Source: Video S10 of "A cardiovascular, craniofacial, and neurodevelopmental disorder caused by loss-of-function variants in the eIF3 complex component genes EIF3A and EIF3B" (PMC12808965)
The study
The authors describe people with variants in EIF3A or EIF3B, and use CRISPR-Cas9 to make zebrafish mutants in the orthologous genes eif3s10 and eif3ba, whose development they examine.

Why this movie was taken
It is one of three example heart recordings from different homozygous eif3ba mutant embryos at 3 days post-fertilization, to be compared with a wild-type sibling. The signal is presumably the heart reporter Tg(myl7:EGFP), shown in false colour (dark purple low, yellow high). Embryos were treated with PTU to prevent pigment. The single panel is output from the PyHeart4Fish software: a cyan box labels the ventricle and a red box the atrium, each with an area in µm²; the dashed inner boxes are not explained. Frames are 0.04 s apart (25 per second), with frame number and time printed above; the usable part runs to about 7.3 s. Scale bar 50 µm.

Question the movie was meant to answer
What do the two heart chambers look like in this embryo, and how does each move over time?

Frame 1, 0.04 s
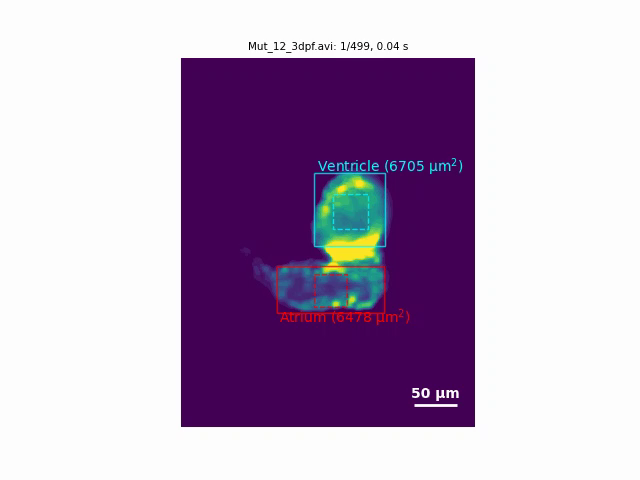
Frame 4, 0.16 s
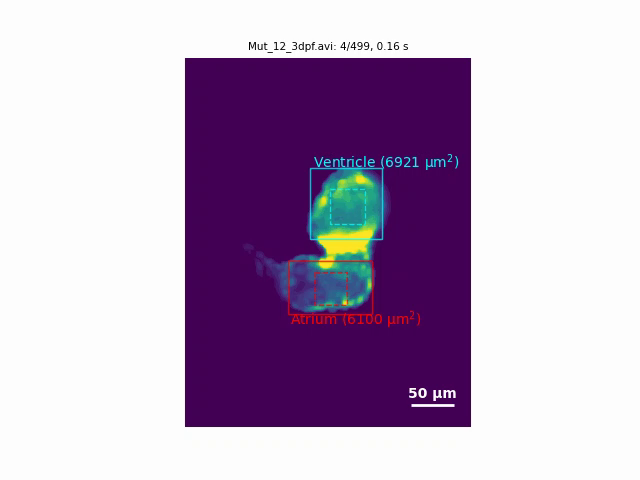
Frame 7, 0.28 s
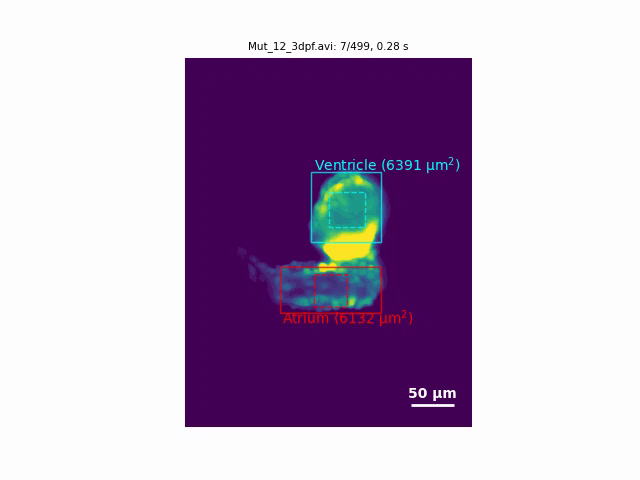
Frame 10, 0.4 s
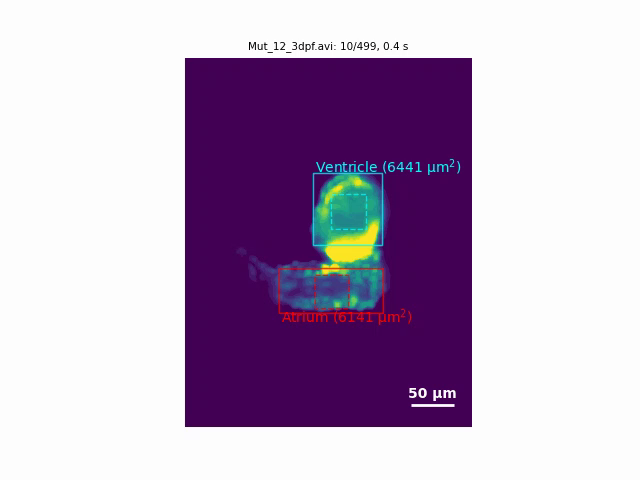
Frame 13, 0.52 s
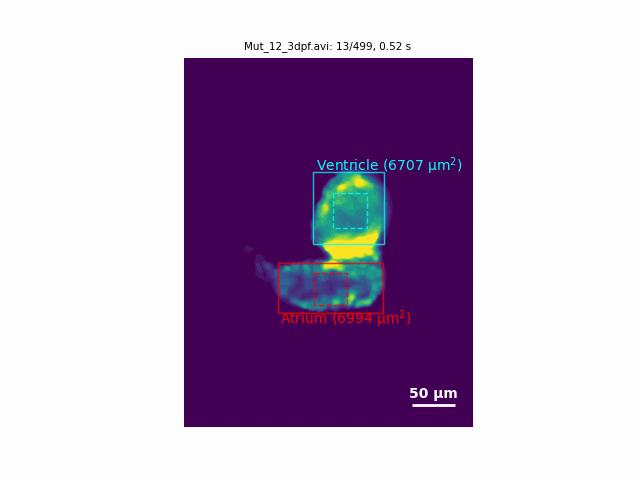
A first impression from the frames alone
The ventricle narrows without shortening, and may elongate slightly, in systole. From full (frames 4, 27, 131) to contracted (7, 10, 21, 125, 183), the ventricular box loses about 4-5% of its width while its height barely changes. Including the dense canal-side muscle, the distance from far pole to canal looks a few µm longer in systole, not shorter. This would explain why the total outline does not shrink: the chamber changes shape instead of losing area. Inference: circumferential shortening may dominate with weak or absent longitudinal shortening, or the ventricle may tilt into the plane. If real, this is anisotropic contraction and not a uniformly weak one.

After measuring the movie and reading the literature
Ventricle's apparent lengthening is mostly zoom and rocking
In this one mutant fish embryo the weakly beating ventricle narrows slightly with each beat, but most of its apparent stretching can be traced to a movie that re-zooms every frame and to the chamber rocking by about 6 to 10 degrees; whether it truly fails to shorten in three dimensions is untested.

The question was whether this eif3ba mutant ventricle contracts around its girth but not along its length, perhaps stretching as it squeezes. The deciding tests, 3D imaging or cell tracking, cannot be run on these files, and I did not validate the registration on a wild type. All main conclusions concern one embryo.

The heart beats about 129 times a minute. The ventricle is widest when the atrium is small, so the narrow phase is taken as ventricular contraction. Narrowing is seen: 4-6% at thresholds 15-90, and about 4.5% when phase is chosen independently by band position. On the raw screen, pole to lower edge of the bright canal-side muscle grows 2-4%.

Two things inflate that growth. First, the display magnifies contracted frames about 2% more, shown by the scale bar and by printed area over box size. This also shows that the printed area is essentially box width times height. Correcting the zoom does not abolish elongation: +0.3 to +2.3% remains by threshold, +0.9 to +2.7% to the contour notch, and about 3% in the phase average. The gain sits in the thickening bright band.

Second, the ventricle rocks. The line from pole spot to band centroid swings from -12.5 to -3.9 degrees while those points come 2.4% closer, though the band changes shape. Registration of 20 beats gives 6.5-9.3 degrees of rotation and axial stretch of 0.994-1.002. In a chamber-fixed frame width falls about 3-4%, and length changes by -3.6 to +1.5% with no settled sign.

So weak narrowing is supported, true elongation is not, and little lengthwise change is what remains in projection. Anisotropy is undecided: registration without the band favours it (0.976 across, 1.002 along), with the band it is nearly absent (0.992, 0.994). Roll out of plane is untested.

Other movies do not make a rule. Of two other eif3ba mutants, one doubtfully resembles this and one shortens on both axes (9% and 15%). The eif3s10 wild type shortens 26% by 25%, so large shortening is detected; the eif3ba wild type is threshold-dependent.

The paper's text and Figure 4 give rate, rhythm and traces, not axes. Regional anisotropy in zebrafish ventricle is already reported (PMC13312083). I put 70% on zoom plus rocking explaining most of the apparent elongation. The practical point: measurements from these exported movies need per-frame scale correction.

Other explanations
1) Truly anisotropic (girth-dominant) contraction. For: chamber-frame width -3 to -4% with length near 0; registration without the band 0.976 vs 1.002; mut8 loosely similar. Against: with the band, nearly isotropic (0.992 vs 0.994); landmark distance -2.4%; mut86 shortens. About 0.2.
2) Out-of-plane tilt or roll hiding shortening. For: the chamber visibly rotates in plane. Not testable in one 2D view. About 0.4 that it contributes.
3) Threshold effect from brighter contracted muscle. For: gain lies in the band and varies with threshold. Against: the band also changes shape visibly. About 0.6 that it contributes.
4) Passive stretch of the base by atrium or canal. For: the pole-to-canal distance is longest around the narrow phase. Against: no fixed tissue landmark was shown to lengthen. About 0.1.
Rivals 2 and 3 can act together with the best explanation.

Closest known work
Nearest opened: PMC13312083 (passages), 4D light-sheet nuclear tracking showing regionally anisotropic ventricular deformation in embryonic zebrafish. Same: anisotropic ventricular deformation. Differs: 3D, no eif3 mutants, area ratios. Left as new: only an unproven claim about loss of lengthwise shortening in one eif3ba mutant. PMC12808965 (opened): same movies, weak beats, no axis analysis. PMC10126419 (opened): same software, area-based contractility. PMC10283270 (opened): single-cell contractility in larvae, names strain analysis as future work. PMC12785441 (opened): routine long- and short-axis measurement at 3 dpf. PMC2291041: search abstract only (wall motion at 2-5 days). A paper on zebrafish ventricular anisotropic deformation, cited in PMC13312083, was searched for and not found.

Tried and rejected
Fixed-scale panel: rejected, zoom follows the beat. Phase by total mask area in the main movie: rejected, the mask picks up the band and atrial bright spot and selects the opposite phase, giving length -3 to -12% and width +5 to +6%. The same automatic method was used for the other movies, so their values are rough. Notch at threshold 110 and band threshold 150 in the rotated frame: unstable. Consecutive repeated frames: none found. Label reading by OCR was unavailable, so printed areas were taken from the supplied sheets.

